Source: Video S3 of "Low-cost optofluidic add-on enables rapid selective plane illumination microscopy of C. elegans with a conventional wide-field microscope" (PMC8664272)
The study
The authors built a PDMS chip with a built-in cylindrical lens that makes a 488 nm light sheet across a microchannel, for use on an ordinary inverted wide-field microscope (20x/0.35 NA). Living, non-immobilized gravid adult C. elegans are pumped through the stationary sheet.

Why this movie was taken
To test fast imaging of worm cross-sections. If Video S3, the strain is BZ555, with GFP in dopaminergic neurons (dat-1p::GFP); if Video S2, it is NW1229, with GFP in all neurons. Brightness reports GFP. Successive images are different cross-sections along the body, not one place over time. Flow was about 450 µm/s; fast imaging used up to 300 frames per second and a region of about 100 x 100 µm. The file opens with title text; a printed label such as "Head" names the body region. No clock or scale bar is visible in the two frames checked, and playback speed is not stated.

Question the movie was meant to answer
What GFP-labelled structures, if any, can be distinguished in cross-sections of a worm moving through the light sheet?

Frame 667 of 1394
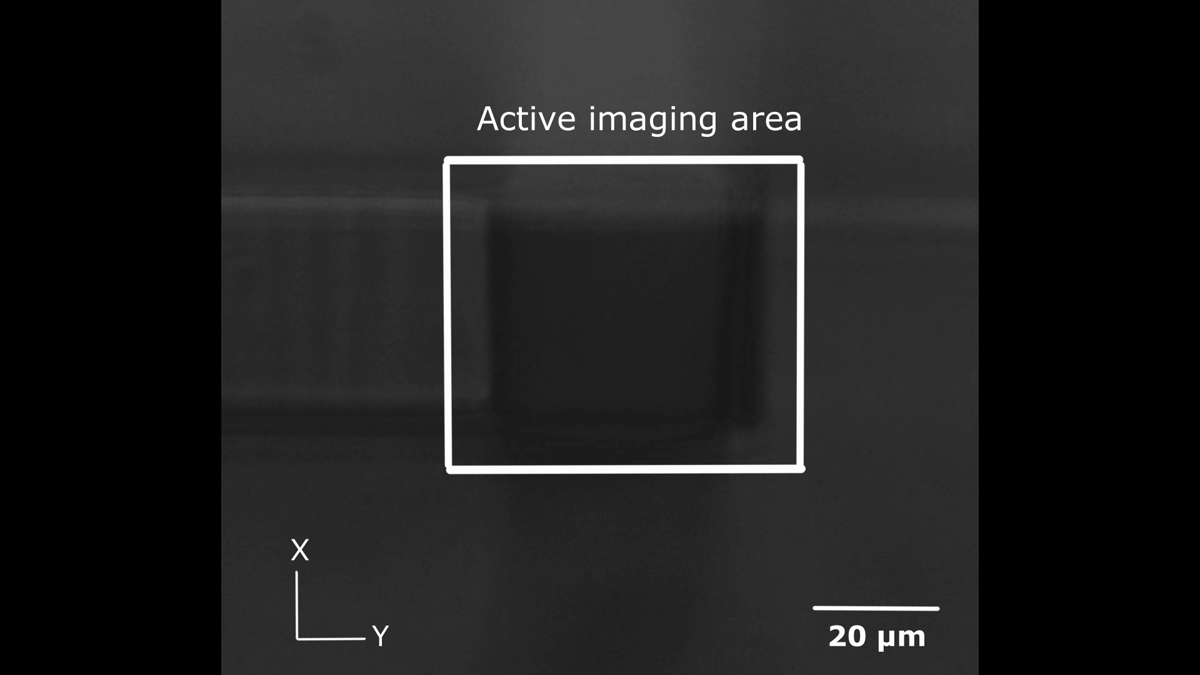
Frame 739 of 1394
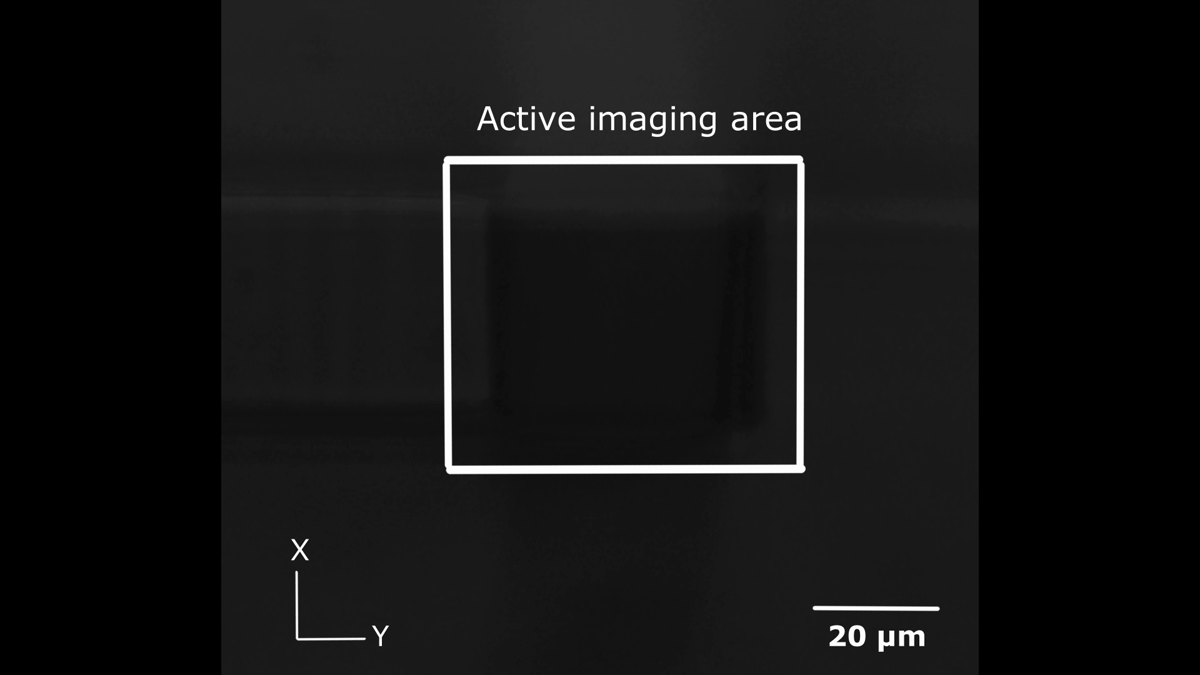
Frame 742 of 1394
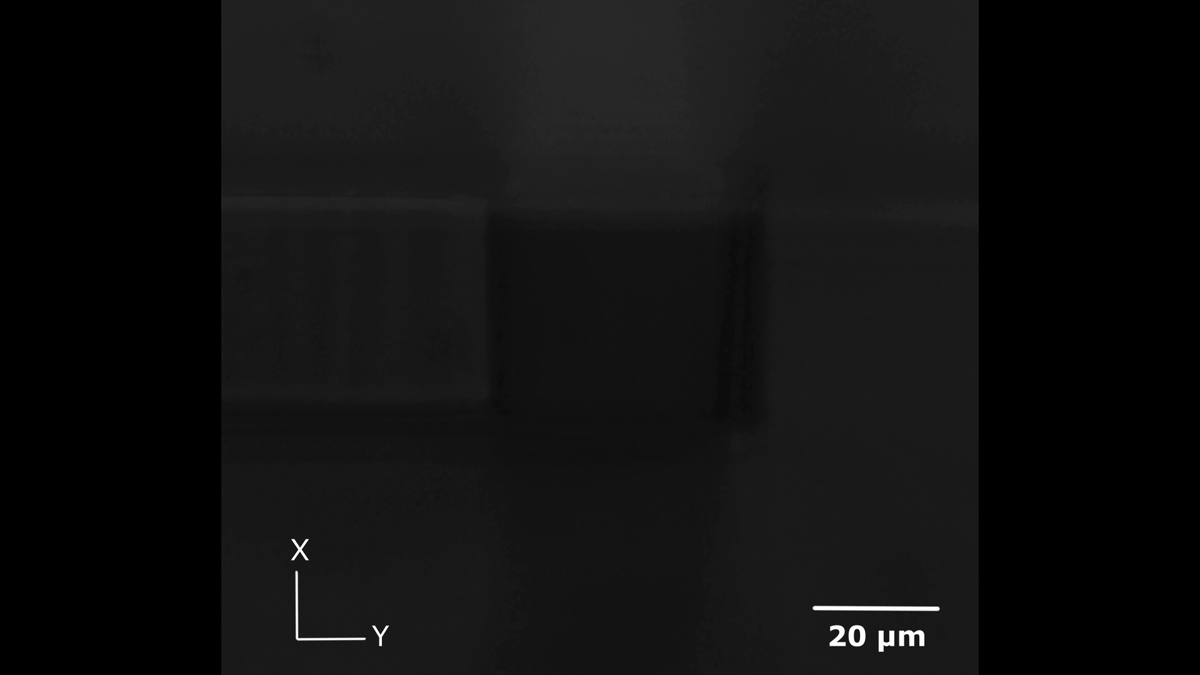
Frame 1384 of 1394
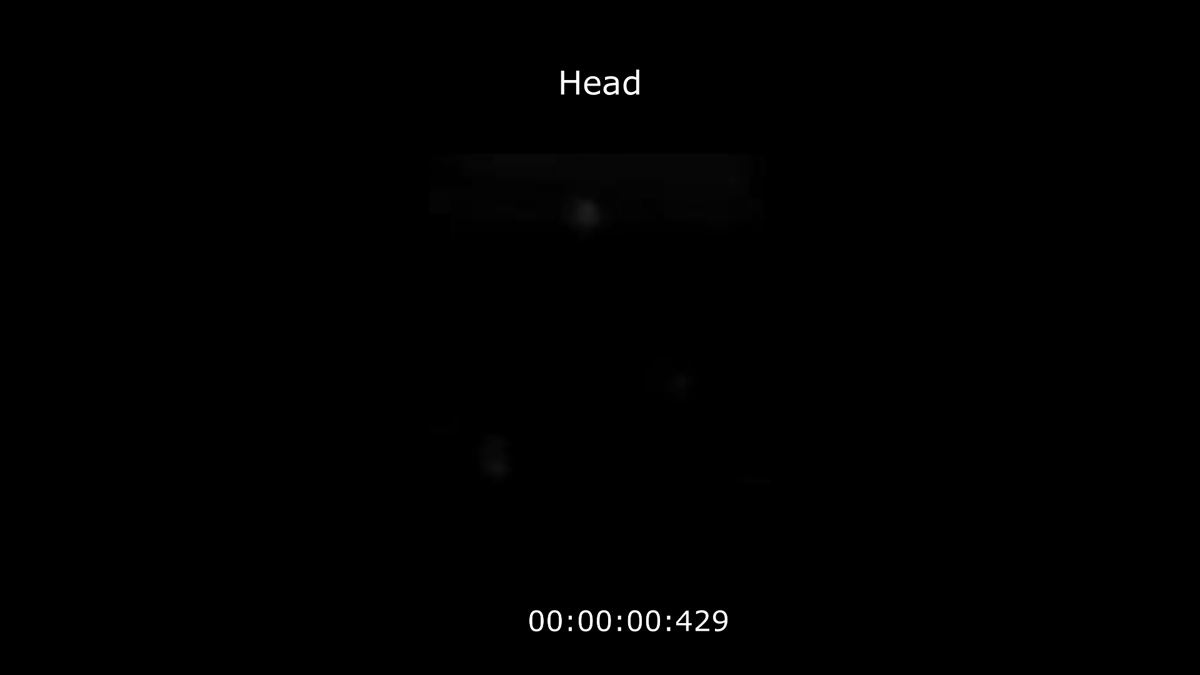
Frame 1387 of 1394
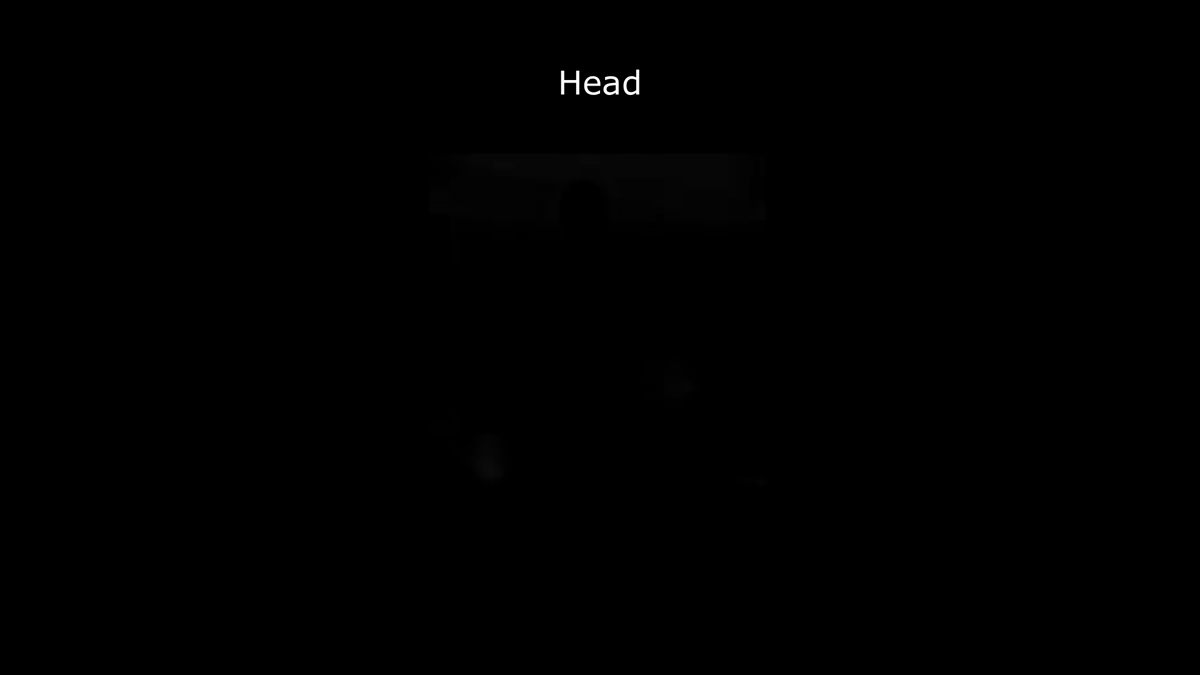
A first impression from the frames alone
The unidentified third signal lies equally far from both ADE-derived signals, as a midline process would; it may be the PDE axon in the ventral cord. Seen: three compact signals. Using the earlier 20 µm bar, the two brighter ones are about 40 µm apart. The faint third is about 31 µm from each, so it lies on the perpendicular bisector of the pair, roughly 23 µm off the line joining them. Note 14 traces the brighter two back to the ADE-labelled pair. Known: ADE cells are a left-right pair, so the bisector approximates the dorsoventral midplane. PDE axons enter the ventral cord and send a branch forward. Inference: the third signal may be the anterior PDE process in the cord near the head. If so, the method detects a fine neurite whose soma lies far outside the imaged region, and the movie contains a PDE structure although the summary says PDE was not imaged. It would also give the section a ventral side. Only one dim, compressed section was measured here, so equal spacing could be chance.

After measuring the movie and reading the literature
Faint third dot may be a ventral process
In the last three cross-sections of one worm, a faint third glowing dot lies about equally far from two head nerve-cell signals, roughly where a known forward branch of a mid-body dopamine neuron should run, but the equal spacing does not hold in earlier sections and the clip cannot show which cell the dot belongs to.

What the claim most needs cannot be done here: the clip ends before the spot can be followed back to PDE, there is no second BZ555 movie, and no non-GFP worm was filmed. The one test that could be run, whether the spot keeps its place between the two ADE signals, came out mixed.

BZ555 worms make GFP in eight dopaminergic neurons: four CEP and two ADE in the head, two PDE further back. Just behind the ADE-labelled sections a faint third spot appears. It is real in 3 of 3 final distinct sections (412, 421, 429 ms), grey 5 to 9 over zero background, with only 2-4 of 154 boxes brighter. In those three sections it lies 0.4-1.1 µm from the bisector of the ADE pair under 16 ways of measuring, and about as far out as the ADE signals (23.3 against 21.4 µm). That fits a cord beneath the body wall better than gut.

The equal spacing is less telling than it looks. Averaging repeated frames reveals very faint lobes at nearly the same pixels in two earlier sections (1294, 1315). There they are 2-3 µm off the bisector and only 14-16 µm out: 0 of 2. The ADE signals slide left past an almost stationary site, and the offset passes through zero. The ADE spots are also fading tails, with peaks some 60 ms apart.

Which process it is remains open. A bright structure in CEP- and ADE-labelled sections sat at the same pixels earlier; four blank sections separate the last lobe from the spot, but a link below detection is plausible. A process running parallel to the flow would stay still, as the spot does, but so might a glint lit only when the worm is present. The spot's side is probably ventral, because two CEP somata persist opposite it and the authors' schematic puts the dorsal pair further back. That is inference.

The PDE branch is expected anatomy. With a dat-1 reporter, PDE axons reach the ventral cord and branch forward. The source paper never mentions PDE and marks no third spot in Fig. 7, yet its schematic draws an unlabelled ventral line at this level. The pan-neuronal movies show only that cords appear as compact spots.

I accept the spot and its geometry in three sections of one worm, keep PDE as the likeliest single source at about 45%, and judge that the movie cannot decide. If right, it is known anatomy left unlabelled.

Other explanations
1. CEP or ADE process trailing from the ventral ganglion, about 30%. For: a bright structure sits at about (690,380) in 1135-1213, and faint lobes at 1294 and 1315 lie within about 5-9 px of the later spot, so a link below detection is plausible. Against: four blank sections, and most of the earlier cluster drifted left to 650-667 px by 1273-1303.

2. Gut autofluorescence, about 10%. For: intestine starts near this level (established knowledge); no non-GFP worm. Against: single compact spot 23 µm from the pair midpoint, as peripheral as ADE.

3. Fixed glint, scatter or compression artefact, about 10%. For: site nearly constant while the ADE spots drift; grey at most 9. Against: nothing there before the worm or in 1333-1354; a graded peak in three successive sections.

4. Other, including an unrelated off-midline signal, about 5%.

Separately from identity, the equal spacing itself may be coincidence (about 40%).

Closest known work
Nearest: PMC3680500 (opened). Pdat-1::GFP or Posm-6::GFP shows the PDE axon reaching the ventral cord and branching forward and back. Same: reporter, neuron, place. Differs: immobilised confocal near the soma; the passages read do not say how far forward it reaches. Left as new: at most seeing it, unlabelled, in a pumped worm's cross-section, which is not proven here.
PMC8664272 (opened): source; the schematic draws a ventral line, unlabelled.
PMC5765345, PMC7252274, PMC10801581, PMC7877767, all opened: dopaminergic cell classes, ADE behind the second bulb, or PDE function; no cross-section of this level in the text read.
PMC9710760 (opened): no match for PDE.

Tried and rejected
- Scale error: same bar early and late.
- Centroid choice: 16 settings do not change the geometry.
- Fixed glint present without a worm: excluded; glint lit only with the worm is not excluded.
- Clean separation from the earlier cluster, which my first report argued: withdrawn in part, since lobes at 1294 and 1315 lie close to the later site. The blank gap is four sections, not five.
- Repetition in S1/S2: wrong strain, so only a check that cords appear as compact spots.
- How far forward the PDE branch extends in dat-1::GFP adults: seven searches and opened papers gave no explicit statement.

